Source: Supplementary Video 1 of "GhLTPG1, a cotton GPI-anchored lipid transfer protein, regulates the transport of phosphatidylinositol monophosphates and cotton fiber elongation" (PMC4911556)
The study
The authors study GhLTPG1, a GPI-anchored lipid transfer protein of cotton. They examine its expression, its location in cells, which lipids it binds, and what happens to cotton fibers when it is silenced.

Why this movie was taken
It is part of the live-cell work on GhLTPG1 and phosphatidylinositol monophosphates. Tobacco leaves were infiltrated with a mix of Agrobacterium strains so that epidermal cells transiently express GhLTPG1-eYFP (yellow fluorescence) and 2xFYVE-mCherry (red), a marker that reports PtdIns3P. Cells were viewed by confocal microscopy two days after infiltration. The first and last frames are a single panel overlaying both fluorescence signals on a grey image of the tissue; the two signals were captured separately, taking about 7.2 s, apparently per frame. The file has 22 frames. The frames seen carry no clock or scale bar. The white arrow and asterisk were added by the authors.

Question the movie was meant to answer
Where are GhLTPG1 and the PtdIns3P marker in living leaf epidermal cells, and how, if at all, do their signals change over time?

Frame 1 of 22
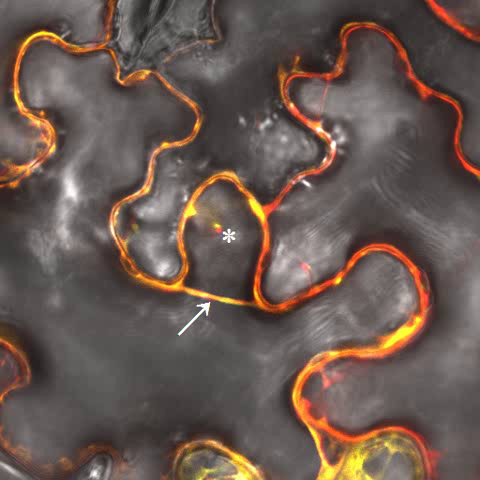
These are living tobacco epidermal pavement cells, whose interlocking lobes outline the jigsaw pattern. A large central vacuole normally presses the cytoplasm into a thin layer beneath the plasma membrane, crossed by strands along which actin and myosin move organelles. GhLTPG1 carries a GPI anchor, so after passing through the ER and Golgi it should sit on the outer face of the plasma membrane. 2xFYVE-mCherry is made in the cytosol and binds PtdIns3P, typically on endosomes and the vacuolar membrane. The experiment asks whether the two share sites and move together.

At this moment both reporters line the cell edges, overlapping in many stretches, while their ratio varies along the borders, probably because neighbouring cells express different amounts. That overlap cannot separate plasma membrane from the cytoplasm and vacuolar membrane pressed against it. Both also label a thin strand across the base of one lobe (arrow), probably a cytoplasmic strand bordering the vacuole. Inside that lobe, by the asterisk, a GhLTPG1 spot lies beside a 2xFYVE spot; they could be two bodies, or one that moved between the sequential captures. GhLTPG1 also forms a mesh in the cells at the lower edge, possibly ER or cortical cytoplasm. One frame cannot show movement.

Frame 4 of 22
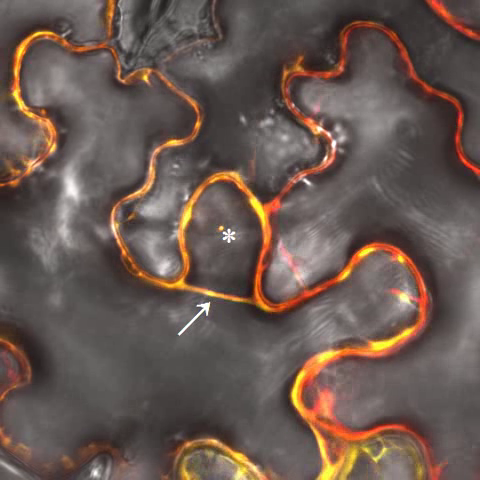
The cytoplasm is streaming, so part of both signals is carried in moving material while the cell outlines stay fixed. Over about 22 s, if each frame took 7.2 s, the thick GhLTPG1-rich patch along the large lobe thins and shifts along the edge, and new patches appear farther around it. A small body carrying both signals comes to lie inside that lobe. The neighbouring cell, showing mainly 2xFYVE, extends a strand across its corner and reshapes a cytoplasmic mass. Actin and myosin probably drive this.

GhLTPG1 in these patches is probably in ER or other secretory membranes; plasma membrane alone would not move this way. Unbound 2xFYVE may also fill cytoplasm, so shared flow does not prove shared membrane.

Beside the asterisk, the separated spots come into register as one spot. This favours a single dual-labelled body that had moved between captures, though two bodies meeting remains possible. The arrowed strand persists.

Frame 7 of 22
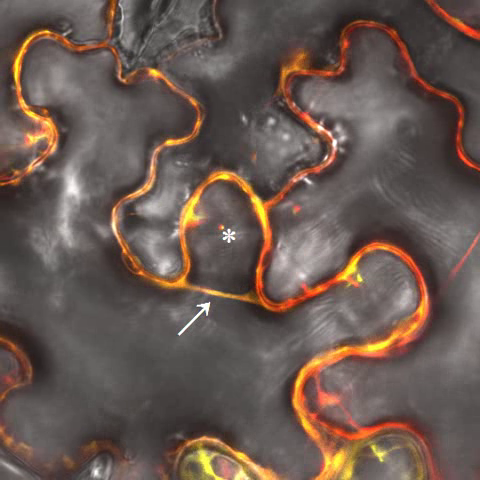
Streaming sweeps cytoplasm around the inside of the large lobe, carrying both reporters. A body near the lobe tip travels over its top and settles at the near shoulder, the one facing the asterisk lobe, within about 22 s, where it joins GhLTPG1-rich cytoplasm already lying along the edge. While it moves, the 2xFYVE spot sits well ahead of the GhLTPG1 spot; once it slows, they lie almost together. One dual-labelled body captured first for GhLTPG1 would give this, though two bodies travelling in file are possible. Either way, transport is shared but a common membrane is unproven.

The neighbouring cell loses its 2xFYVE strand across the corner, leaving a stub at the edge and a spot inside the cell. Its cytoplasmic mass is drawn out into a node held by thin strands, as expected if actin-based strands are being remodelled.

In the asterisk lobe, a GhLTPG1-rich patch swells inward with some 2xFYVE, while the small dual-labelled spot barely moves, so it is probably tethered or outside the stream. The arrowed strand persists; a GhLTPG1-rich bulge appears on it only briefly, suggesting material moves along it.

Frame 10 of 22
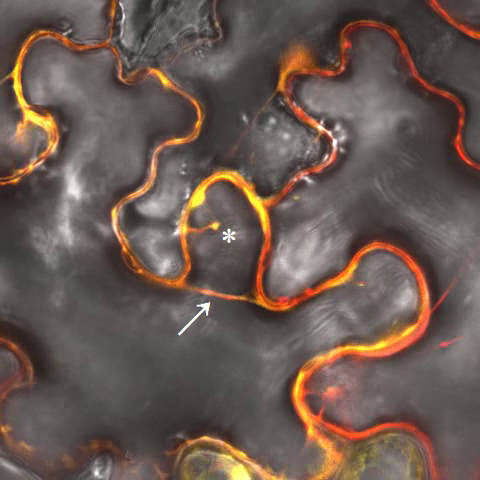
The cytoplasm keeps reorganising its strands, and the asterisk spot is now visibly tethered. A thin strand carrying both reporters links it to the lobe edge, first faint and arched, then straight, while the spot shifts slightly edgeward and gains GhLTPG1 signal. This supports the tethering suggested earlier: the spot is probably a strand tip or a strand crossing the focal plane. Meanwhile the swollen GhLTPG1-rich patch rounds up and slides along the edge toward the lobe tip.

The body at the large lobe's shoulder thins to a remnant as GhLTPG1-rich material moves away along the edge, probably rejoining the stream. Across the lobe's lower border, GhLTPG1-rich cytoplasm inside the lobe lies against a 2xFYVE-rich layer in the neighbour, so expression probably differs between the cells. That neighbour's node loses its long strand and keeps short ones.

The arrowed strand stays put but loses GhLTPG1 relative to 2xFYVE. The two signals therefore share this route without keeping a fixed ratio.

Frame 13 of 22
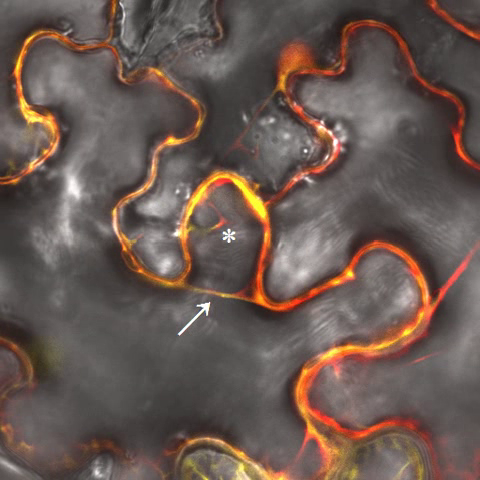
The asterisk spot now looks like a bend or junction in a strand network rather than a free body. Its tether bows, and a second thin strand, mainly 2xFYVE and only a faint trace before, becomes clear from the spot toward the lobe's upper edge. 2xFYVE outlines both strands at once, closing a loop around an unlabelled pocket, probably vacuole, so these are two connected strands. This favours the earlier idea of a strand passing through the focal plane. At the end 2xFYVE keeps the bend and the upper strand while the tether holds only faint GhLTPG1, as if the tether were being lost between the two captures. The rounded GhLTPG1-rich patch flattens along the edge, probably spreading with the stream.

The neighbouring cell dismantles its node: it first branches into a mesh, then shrinks to a small 2xFYVE-rich mass and finally a stub on the edge. Nearby, a 2xFYVE-rich strand reaching the large lobe's border thickens steadily, so cytoplasm is probably being rerouted. Inside that lobe, the GhLTPG1-rich layer thins and breaks into patches.

The arrowed strand regains GhLTPG1 relative to 2xFYVE, so its earlier loss was a fluctuation, consistent with uneven traffic along the route. Both signals then weaken, so it carries less material or is leaving the focal plane.

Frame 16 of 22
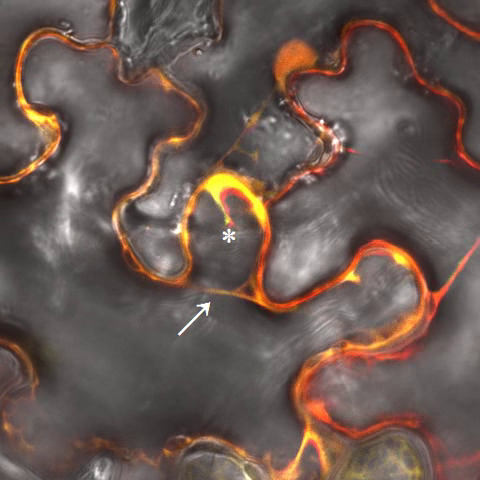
The strand left at the asterisk is the upper one: the old tether has gone, and the remaining strand slides along the membrane-lined edge of its lobe. Its attachment moves from the side toward the tip while the inner end stays near the asterisk. It carries both reporters, which nearly coincide at first; then 2xFYVE lies ahead of GhLTPG1 in the direction of travel. As it arrives, GhLTPG1-rich material piles up at the lobe tip, probably delivered by streaming.

In the large lobe, a dual-labelled body appears at the far shoulder and starts over the top toward the near shoulder, again with 2xFYVE ahead. This body and the asterisk strand travel in opposite directions at the same time, yet 2xFYVE leads in both. A fixed misalignment of the two images cannot do that; structures carrying both reporters and captured first for GhLTPG1 can, although partly separate membranes remain possible. The GhLTPG1-rich layer along the lower border broadens inward, away from the neighbour's 2xFYVE-rich layer, which strengthens the case for two cells with different expression.

The arrowed strand becomes very faint away from its fork, while the end near the bend widens into an open triangle, so even this route is being remodelled or tilting out of focus. In the cell beyond the asterisk lobe, a rounded body filled with both signals, possibly a nucleus, brightens as it comes into view.

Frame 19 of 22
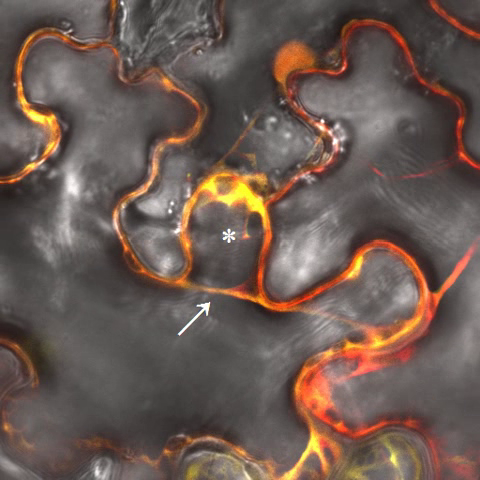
Streaming carries a second body over the top of the large lobe along the same route and in the same direction as the first. The dual-labelled body leaves the far shoulder, is drawn out along the edge, and by the end apparently merges with the patch at the near shoulder. 2xFYVE leads GhLTPG1 midway, toward the near shoulder, and the two come together on arrival. At the same time the asterisk strand moves the opposite way, with 2xFYVE ahead on its own leading side. The lead therefore follows each structure's direction of travel, which favours dual-labelled structures imaged first for GhLTPG1, though shared cargo flow still does not prove a shared membrane.

At the asterisk, the strand keeps sliding past the lobe tip to the other side, taking its inner end with it. The GhLTPG1-rich pile at the tip opens into a mesh around rounded gaps, probably organelles or vacuole pockets excluding it.

The neighbour's 2xFYVE-rich cytoplasm swells along the border, also with unlabelled gaps, as expected if much of the marker is unbound in cytosol. A thin strand newly bridges the large lobe's mouth. The arrowed strand brightens again and its fork partly fills with 2xFYVE-rich material, so that route endures.

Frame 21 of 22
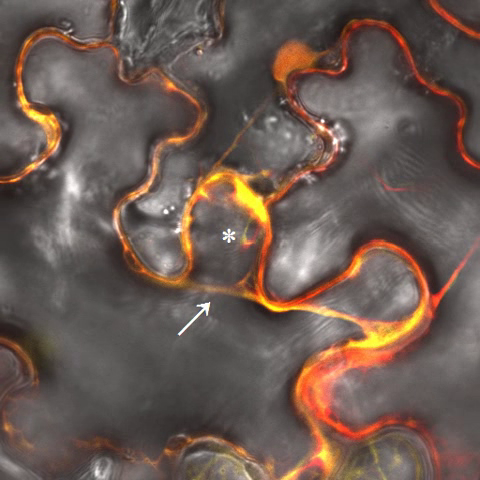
The large-lobe cell is turning its newest strand into a main route. The thin bridge across the lobe's mouth thickens sharply within about 14 s and carries both reporters. GhLTPG1-rich cytoplasm first gathers at both its ends, along the lower border and at the bend beside the arrowed strand, then fills the bridge. The arrowed strand brightens toward that bend, then dims in both signals while its basal fork reopens. Material has probably drained from it into the bridge, though supply from the lower border is equally possible.

At the asterisk, the strand keeps moving edgeward and now appears as two separated traces, with 2xFYVE ahead of GhLTPG1, again fitting one strand shifting between captures. The GhLTPG1-rich mesh condenses onto the same shoulder, probably swept the same way.

The neighbour's 2xFYVE-rich cytoplasm loses its gaps and spreads as its feeder strand thins, so stored cytoplasm is probably being redistributed.

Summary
In these tobacco epidermal cells, cytoplasm forms a thin layer around the vacuole, crossed by strands. Both reporters line the cell edges throughout, while streaming, probably driven by actin and myosin, redistributes part of each. Times assume 7.2 s per frame; the 21 images span about 144 s, and the last frame of the file is blank.

At 0 s, a strand (arrow) spans the base of one lobe, and a GhLTPG1 spot lies beside a 2xFYVE spot near the asterisk. By 22 s these coincide. Between 22 and 43 s, a dual-labelled body travels over the top of the large lobe to the shoulder facing the asterisk lobe; between 94 and 130 s, another takes the same route in the same direction. From 50 s, the asterisk spot proves to be tethered, and by 72–79 s it is the junction of two strands. The tether is lost by 94 s; the remaining strand slides along the lobe edge, reaching the tip by 108 s and the other side by 130 s. GhLTPG1-rich cytoplasm gathers along the same path. The arrowed strand persists but varies in brightness, nearly fading at one end around 94–108 s, and forks at the other. Late on, a new bridge across the large lobe's mouth thickens within about 14 s.

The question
Partly answered. GhLTPG1 and 2xFYVE share cell edges, cytoplasmic strands and moving bodies (frames 1, 7, 13, 16, 21). Their outlines at the edges stay put, but their internal signals shift within seconds and their ratio varies. 2xFYVE leads GhLTPG1 in the moving bodies (frames 4–6 and 14–18) and in the asterisk strand, which moves the opposite way (frames 16–17). A lead that follows each structure's own direction best fits dual-labelled structures captured first for GhLTPG1. The movie therefore supports movement together. It does not show that both occupy one membrane or that GhLTPG1 binds PtdIns3P: plasma membrane, cytoplasm and vacuolar membrane are unresolved at the edge, and unbound 2xFYVE may fill the cytosol. Topology adds a caution. A GPI-anchored protein faces the lumen or the outside of the cell (outer leaflet; PMC7704450), whereas 2xFYVE made in the cytosol reads the cytosolic leaflet. Moreover, an Arabidopsis YFP-LTPG was found mainly in the apoplast (PMC3832655), so the moving internal signal here may be newly made or overproduced protein.

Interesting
1. A rounded body carrying both signals emerges in the cell beyond the asterisk lobe: diffuse in frame 7, round by 13, and near a long strand through 21. It may be a nucleus moving into focus; evenly distributed GhLTPG1 signal there could mean released eYFP. Moderately sure it is a nucleus, unsure about release. Test with a nuclear stain, z-stacks and an immunoblot for free eYFP.

2. Cells at the lower edge contain a GhLTPG1 mesh with little 2xFYVE. In one cell it fluctuates until frame 12, then falls to about a quarter by frame 16; in the other it halves by about frame 8, then brightens locally at 18. This could be cortical ER holding newly made protein, or a cell expressing little marker, and a slow change of focus may explain the fading. Moderately sure it is secretory membrane. Test with an ER marker, z-stacks and by blocking protein synthesis.

3. The asterisk strand slides round its lobe while GhLTPG1-rich cytoplasm gathers along its path, and the new bridge fills quickly. Strand remodelling may direct cytoplasmic delivery. The movement is clear; causation is uncertain. Test with an actin marker, latrunculin and faster simultaneous imaging.

